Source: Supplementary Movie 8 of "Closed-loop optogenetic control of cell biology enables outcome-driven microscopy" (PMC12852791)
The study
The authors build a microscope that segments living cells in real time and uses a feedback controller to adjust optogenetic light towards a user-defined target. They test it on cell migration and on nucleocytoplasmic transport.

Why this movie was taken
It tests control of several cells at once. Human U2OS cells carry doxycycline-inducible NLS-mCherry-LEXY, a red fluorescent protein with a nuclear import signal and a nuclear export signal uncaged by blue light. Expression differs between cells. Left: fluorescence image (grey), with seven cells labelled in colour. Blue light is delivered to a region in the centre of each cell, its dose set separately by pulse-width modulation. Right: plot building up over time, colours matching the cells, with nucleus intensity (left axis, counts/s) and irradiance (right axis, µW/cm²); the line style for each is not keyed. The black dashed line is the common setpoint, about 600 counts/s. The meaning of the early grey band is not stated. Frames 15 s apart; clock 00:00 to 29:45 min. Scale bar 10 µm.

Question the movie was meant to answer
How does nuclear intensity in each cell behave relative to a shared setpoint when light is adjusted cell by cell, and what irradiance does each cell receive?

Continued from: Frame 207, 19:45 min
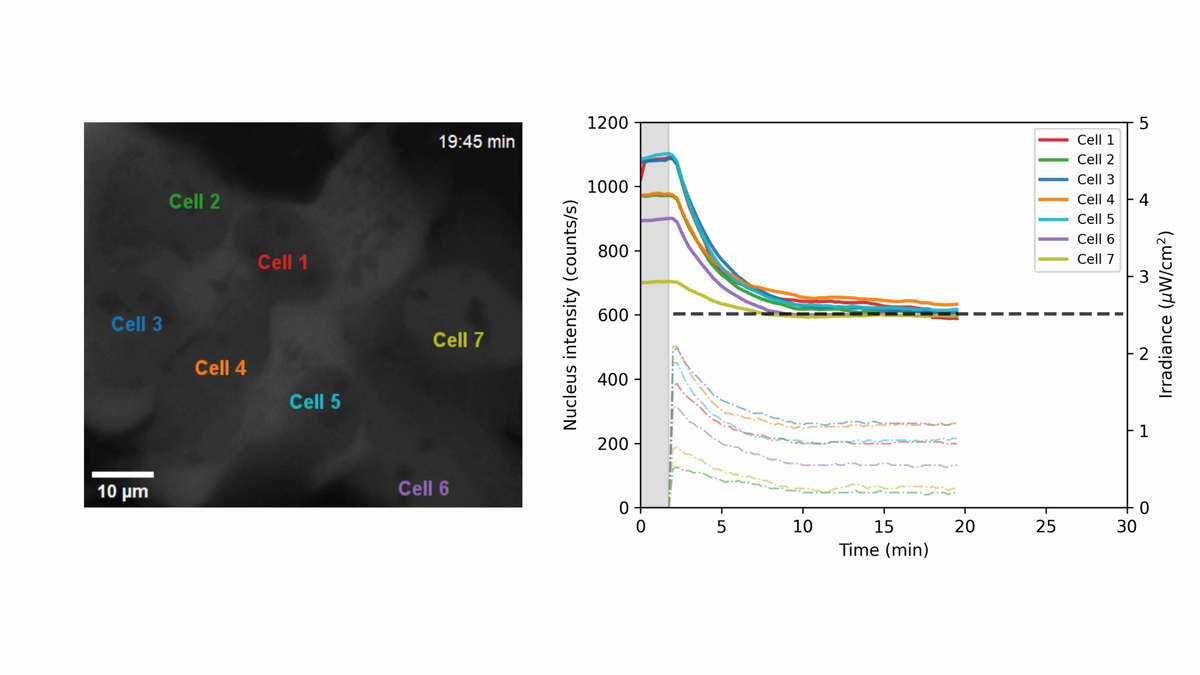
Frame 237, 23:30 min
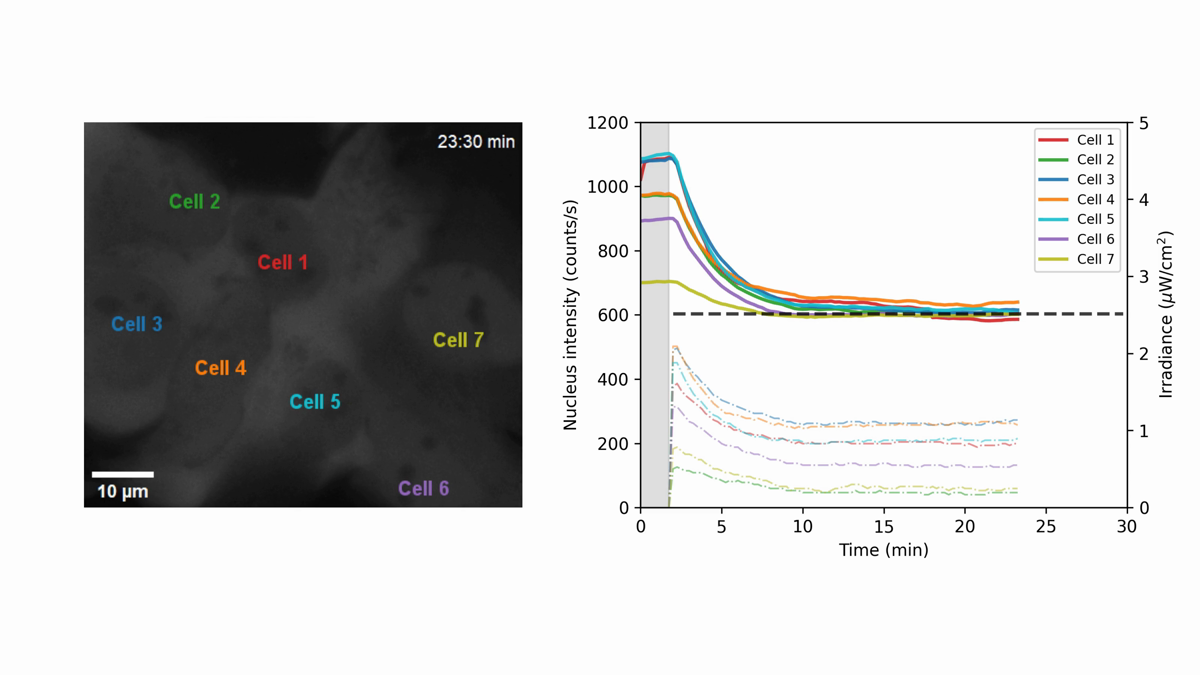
Five of the seven cells keep export and import balanced, but nuclei 1 and 4 drift apart, so the total spread widens from about 45 to 55 counts/s. Nucleus 1 sinks a little further, to about 580 counts/s near 21–22 min, then levels off at about 585. Its interior follows the same shallow dip, so this small loss is probably real. Its dose slips briefly over the same period, from about 0.83 to 0.79 µW/cm², before returning. That is the expected direction for feedback below target, but the response is too small to show that it stopped the loss.

Nucleus 4 dips to about 630 counts/s at about 20–21 min, then climbs back to about 640 while its light stays near 1.1 µW/cm². Import may have gained slightly on export. Alternatively, brighter cytoplasm may be entering the measured area, since the nuclear border remains hard to see.

Nuclei 2, 3, 5, 6 and 7 stay within roughly 15 counts/s of target under steady, unequal doses. Slow cell-to-cell changes in transport or geometry therefore seem to outweigh the small light corrections here.

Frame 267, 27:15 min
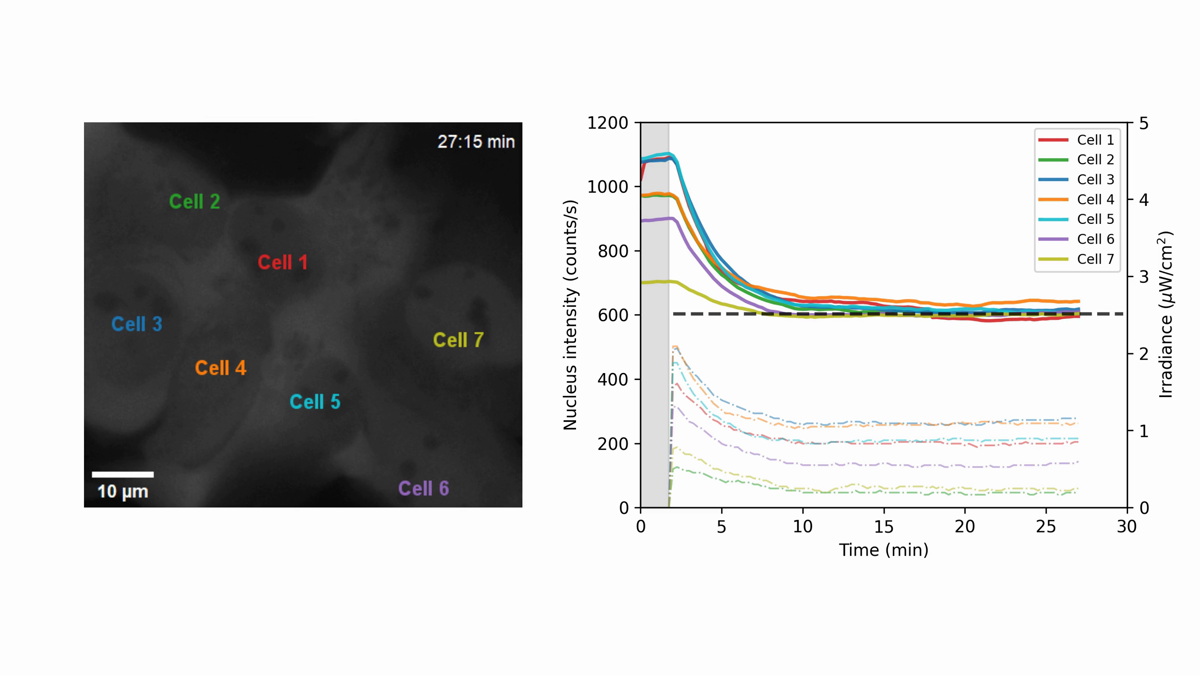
Import has gained slightly on export in cell 1, whose nucleus regains reporter, climbing from about 585 to just under 600 counts/s and nearly reaching the target from below. This shows that its undershoot was reversible, which argues against bleaching as the main cause. Its dose is no lower than at the start of the interval, at just over 0.8 µW/cm², so a fresh cut in light did not drive the recovery. The small earlier dip may have helped after a delay, but slow changes in transport or cell shape could do the same.

Nucleus 4 stops climbing and holds near 640 counts/s under about 1.1 µW/cm², so its offset persists. The other five stay within about 20 counts/s of target, with only slight dose increases in cells 3 and 6. The total spread narrows again to about 45 counts/s, mostly because cell 1 returns. Nucleolar patches look crisper in several cells, but focus or compression could explain that without any change in transport.

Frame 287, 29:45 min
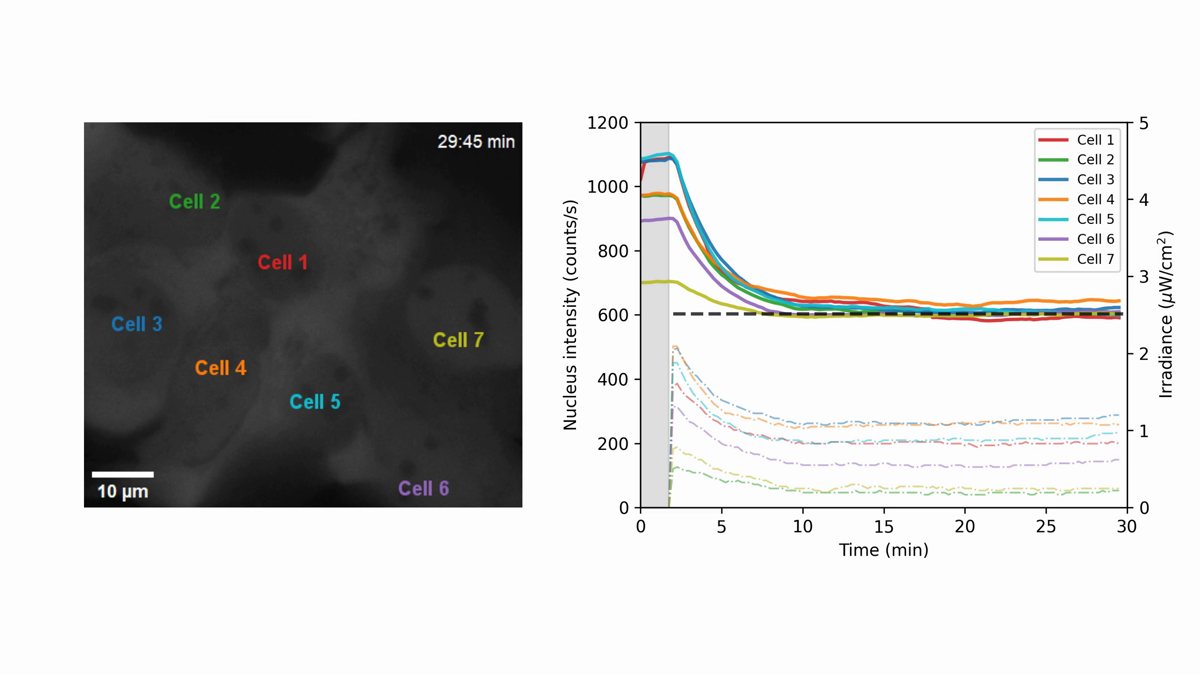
Export and import stay nearly balanced to the end, but several cells receive slightly more light to hold that balance. Nucleus 3 creeps from about 615 to just over 620 counts/s while its dose rises to about 1.2 µW/cm². Doses in cells 5 and 6 also edge up, to about 0.95 and 0.6. Nucleus 6 stays near 610, whereas nucleus 5 eases to about 600 after its dose rises, a small fall in the direction that extra export would give. The added light is as expected from feedback on nuclei above target. In cell 3 import may be gaining slightly, or LEXY export may be weakening under sustained light; the frames cannot separate these.

Nucleus 1's recovery stalls and slips back to about 590 at nearly constant dose, so it did not settle on target. Nucleus 4 remains near 645.

Overall, a spread of about 400 counts/s in the dark has become about 50. Six nuclei finish within roughly 25 of the setpoint, and cell 4 about 40 above it. Final doses differ about fivefold, showing that each cell is held at a similar nuclear level by its own dose.

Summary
Nuclear NLS-mCherry-LEXY reflects a balance between import through its NLS and export through a signal that blue light uncages. From other work, CRM1 carries out that export and LOV2 recages the signal in the dark (PMC4748110). At 00:00 import dominates, and all seven nuclei stand out, with dark levels of about 700 to 1,090 counts/s. Light begins near 2 min. Nuclei dim within about half a minute while the cytoplasm brightens, so the reporter is moving rather than simply bleaching. By 04:30 the loss is slowing in most cells. By 08:30 nuclei 6 and 7 reach about 600, and nuclei 1 and 5 are darker than their own cytoplasm, while nucleus 7 stays brighter than its own. By 12:15 all seven are nearly flat under sustained light. Continued import and recaging probably explain why light stays necessary, though no dark recovery is shown here. Later, nucleus 1 drifts below target by 19:45, partly recovers and slips again, while nucleus 4 reads high. By 29:45 a spread of about 400 counts/s has become about 50.

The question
The movie answers clearly that all seven nuclei converge from above toward the shared setpoint, most of the way by about 10–11 min. At 29:45 six lie within about 25 counts/s of 600, and cell 4 is about 40 above. Irradiance, if it is the broken traces, jumps to about 0.5–2 µW/cm², falls as the error shrinks, then levels off at about 0.2 (cells 2 and 7) to 1.2 (cell 3). Frames 04:30, 12:15 and 29:45 show this. Whether individual control is necessary is answered only partly, since there is no uniform-light or dark comparison. Light spilling between neighbours is also possible: an unlabelled nucleus at the field edge beside cell 2 loses reporter too, unless it was illuminated without a label.

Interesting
Cells 2 and 4 start alike, near 970 counts/s, and fall almost together to 04:30, yet cell 2 receives about a quarter of the light. It may export more readily or catch stray light, which the fading edge nucleus makes plausible. The difference is clear, its cause uncertain. Illuminating each cell alone at several doses would test this, alongside CRM1 inhibition.

Nuclei 1 and 4 depart from target in opposite directions at nearly constant dose. In cell 1 the abrupt drop at about 18 min is probably a change in measured area, because the nuclear interior dims smoothly through it; before that, surrounding cytoplasm probably inflated the reading by up to about 30 counts/s. The slower fall, and the small dip and recovery after 20 min, do appear in the interior, so I am fairly sure that drift is real. For nucleus 4, whose border is lost by about 08:30, I am unsure. Confocal imaging with an independent nuclear marker, at fixed light, would settle this.

Cells 3, 5 and 6 receive slightly more light late on, although nucleus 5 ends a little lower. LEXY export may weaken, import may strengthen, or feedback may simply be accumulating error. The rise is small, so my confidence is low. Constant light for an hour, followed by darkness and a second pulse, would show whether the response declines.

